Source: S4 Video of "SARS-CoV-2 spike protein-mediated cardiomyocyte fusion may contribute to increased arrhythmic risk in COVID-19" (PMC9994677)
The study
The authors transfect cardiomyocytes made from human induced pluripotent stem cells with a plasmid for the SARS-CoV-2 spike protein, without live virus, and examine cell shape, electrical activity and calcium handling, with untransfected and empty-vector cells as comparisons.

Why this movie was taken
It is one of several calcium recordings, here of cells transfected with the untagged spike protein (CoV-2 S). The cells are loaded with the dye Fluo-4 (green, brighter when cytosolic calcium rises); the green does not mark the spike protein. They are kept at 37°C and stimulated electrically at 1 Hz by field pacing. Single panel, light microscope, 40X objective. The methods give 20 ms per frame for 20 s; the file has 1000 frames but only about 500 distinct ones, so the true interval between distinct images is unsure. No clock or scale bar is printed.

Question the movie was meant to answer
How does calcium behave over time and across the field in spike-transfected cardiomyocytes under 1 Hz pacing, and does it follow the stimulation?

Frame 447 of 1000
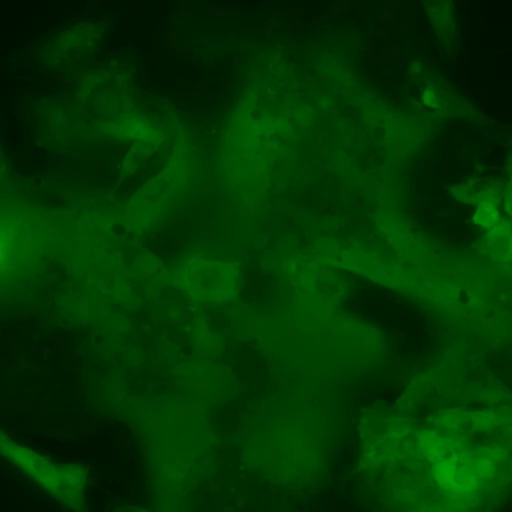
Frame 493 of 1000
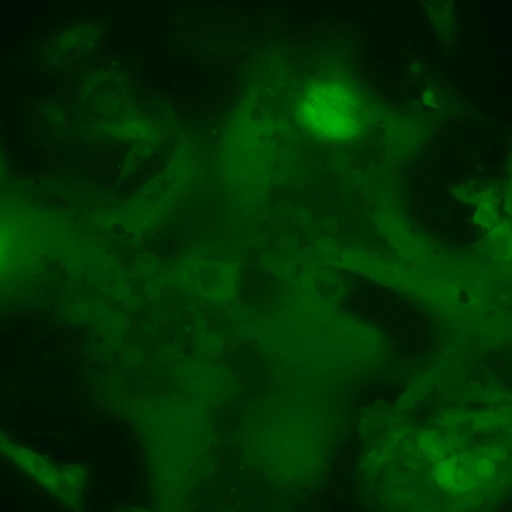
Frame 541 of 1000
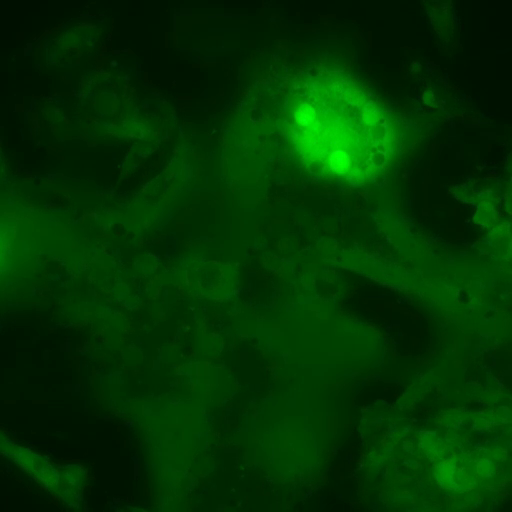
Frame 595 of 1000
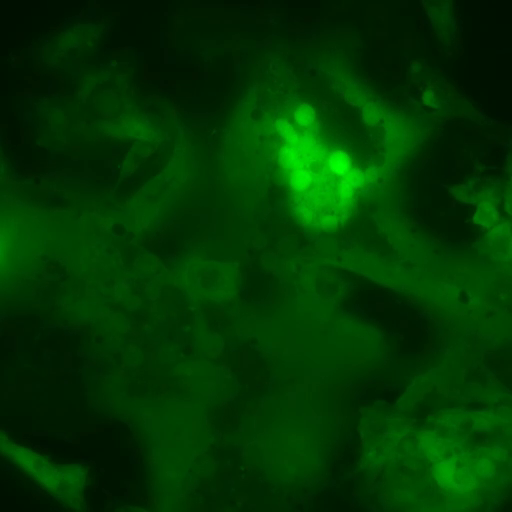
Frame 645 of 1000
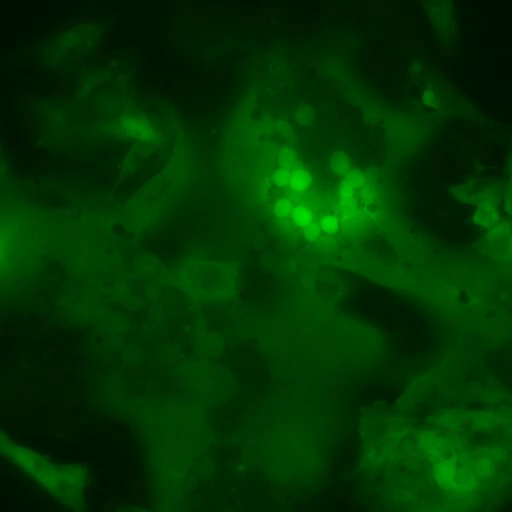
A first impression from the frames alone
The slow wave passes through cytoplasm that has just taken part in a paced beat. Seen: the unlit lower part brightens with the beats near 501 and 547-551, yet the front later crosses it at about the same pace. The wave signal is far brighter than the paced rise. Established: a full paced release should leave ryanodine receptors refractory and stores partly emptied, which often blocks a following wave. Inference: each beat here may discharge only a small part of a large store, or the beat and the wave may use different release sites (coupled versus non-junctional ryanodine receptors, or IP3 receptors). Glow from neighbours could inflate the apparent paced rise.

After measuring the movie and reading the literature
Small paced beats do not stop giant waves
In one fused territory of spike-transfected human heart cells, a slow giant calcium wave crossed regions that had just joined a small paced beat and did not slow at any of the three beats it met, although the wave itself left beats weakened for seconds afterwards.

The tests that would settle the cause, a caffeine pulse, confocal sections and channel block, cannot be run on this movie. One result goes against a simple reading: in S5 the front is slightly slower just after 3 of 4 beats, and after 4 of 4 (by up to 17% at half-maximum) once the paced signal is subtracted. Beats there are tiny, about 2 grey levels.

In S4 itself the observation holds. The field beats every 50 file frames, and one giant wave crosses a multinucleated territory from about frame 461 to 640, meeting beats at 495, 545 and 595. At the two beats where unlit tissue lies well ahead, that tissue rises 8.9 and 11.3 grey levels, against a usual 9. Front speed, allowing for front length, does not fall just after 3 of 3 beats. At 495 it rises even with the paced signal subtracted (0.76 to 0.98); at 545 and 595 it is nearly level (0.68 to 0.73, 0.72 to 0.75). Some individual columns do slow at 545 and 595, and one threshold shows a later drop after 545.

Is the paced rise local? Widefield glow is large near the wave. But after the wave, beats in the territory core fall to 34%, while copies of the same outline placed elsewhere keep 70-81% (0 of 3990 as low), and the core later recovers to 61%. At least about half of the rise therefore seems to come from tissue that the wave affects (inference), though paced and wave signals may lie at different depths. S5 also loses its beats behind the wave, with weaker signal.

The wave is about 12 times the beat. The most economical cause is that a paced beat taps little of the available store; peripheral release in cells without T-tubules is one way to get this. Both are untested, as is the choice between receptors. The reader's surprise assumed a full paced release, for which there is no evidence.

I narrow my earlier suggestion that beats push the wave: the step ahead of the front exceeds the glow control clearly only at 545, speeding survives only at 495, and S5 runs the other way.

The source paper names the wave and plots small beats before a tsunami and smaller ones after it in Fig 4C, without discussing either in the passages read. Late release after beats and waves undiminished by transients in injured heart are known. What is left is a measurement in one territory: real, mostly expected, of modest interest.

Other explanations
1. Glow or an overlying/underlying paced layer makes the paced rise. FOR: widefield; similar paced amplitude just outside; wave light is 28 levels at 4-10 px and 8 at 24-36 px outside the edge. AGAINST: loss of beats follows the territory, 34% against 70-81% in shifted copies, so roughly half or more of the signal is wave-sensitive. As a full explanation 12%. A layer above and one below cannot be separated, so the two signals might still sit at different depths of the same syncytium.
2. Beat release is substantial but has recovered before arrival. FOR: some pixels activate 0.4-1 s after a beat. AGAINST: 48% activate within 0.4 s of a beat without slowing. 10%.
3. A distinct release system (IP3 receptors or non-junctional RyR). No drug test. 10%.
4. Beats push the wave. FOR: speeding at 495, and at 545 the step 24-36 px ahead is 7.1 above usual against 0.2 at the same distance outside the territory. AGAINST: the same excess is only 1.9 against 1.0 at 495; after subtraction the speeding nearly vanishes at 545 and 595; S5 goes the other way. 12% as an additional effect.

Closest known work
Nearest: PMC9994677 (source, opened): same waves under pacing, Fig 4C plots beats before and after a tsunami. Left as new: measured paced rise ahead of the front and front pace across beats.
PMC5796647 (opened by keyword): late sparks and ripples from sites that did not fire or have recovered during a beat; same principle, small events in ventricular cells.
PMC9842683 (opened by keyword): its introduction mentions cryoinjury waves 'with or without diminution by Ca2+ transients', so wave persistence during beats is known; different tissue and injury.
PMC3567046 (opened by keyword): peripheral-first release and no T-tubules in hiPSC-CMs; no giant wave.
PMC8610601 (opened, no match for calcium or wave): spike-driven fusion.
PMC8706945 and PMC3029229: seen in search only.

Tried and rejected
'Beats speed the wave by about 1.6 times' (centre line): narrowed. With front length allowed for and the paced signal subtracted only beat 495 speeds clearly, and S5 slows slightly.
Enlarged step ahead of the front: partly glow; against outside-territory controls it stands only at 545 far ahead.
Pure glow as source of the paced rise: rejected as complete explanation by shifted-territory test.
Bleaching for beat loss: does not fit a territory-shaped loss that recovers.
S5 beat loss: 2.35 to 0.64 (27%; shifted copies median 76%, range 27-109%), weak signal and wide null.
Matching paced to wave fine structure: uninformative. A first S5 run failed for memory and was repeated.

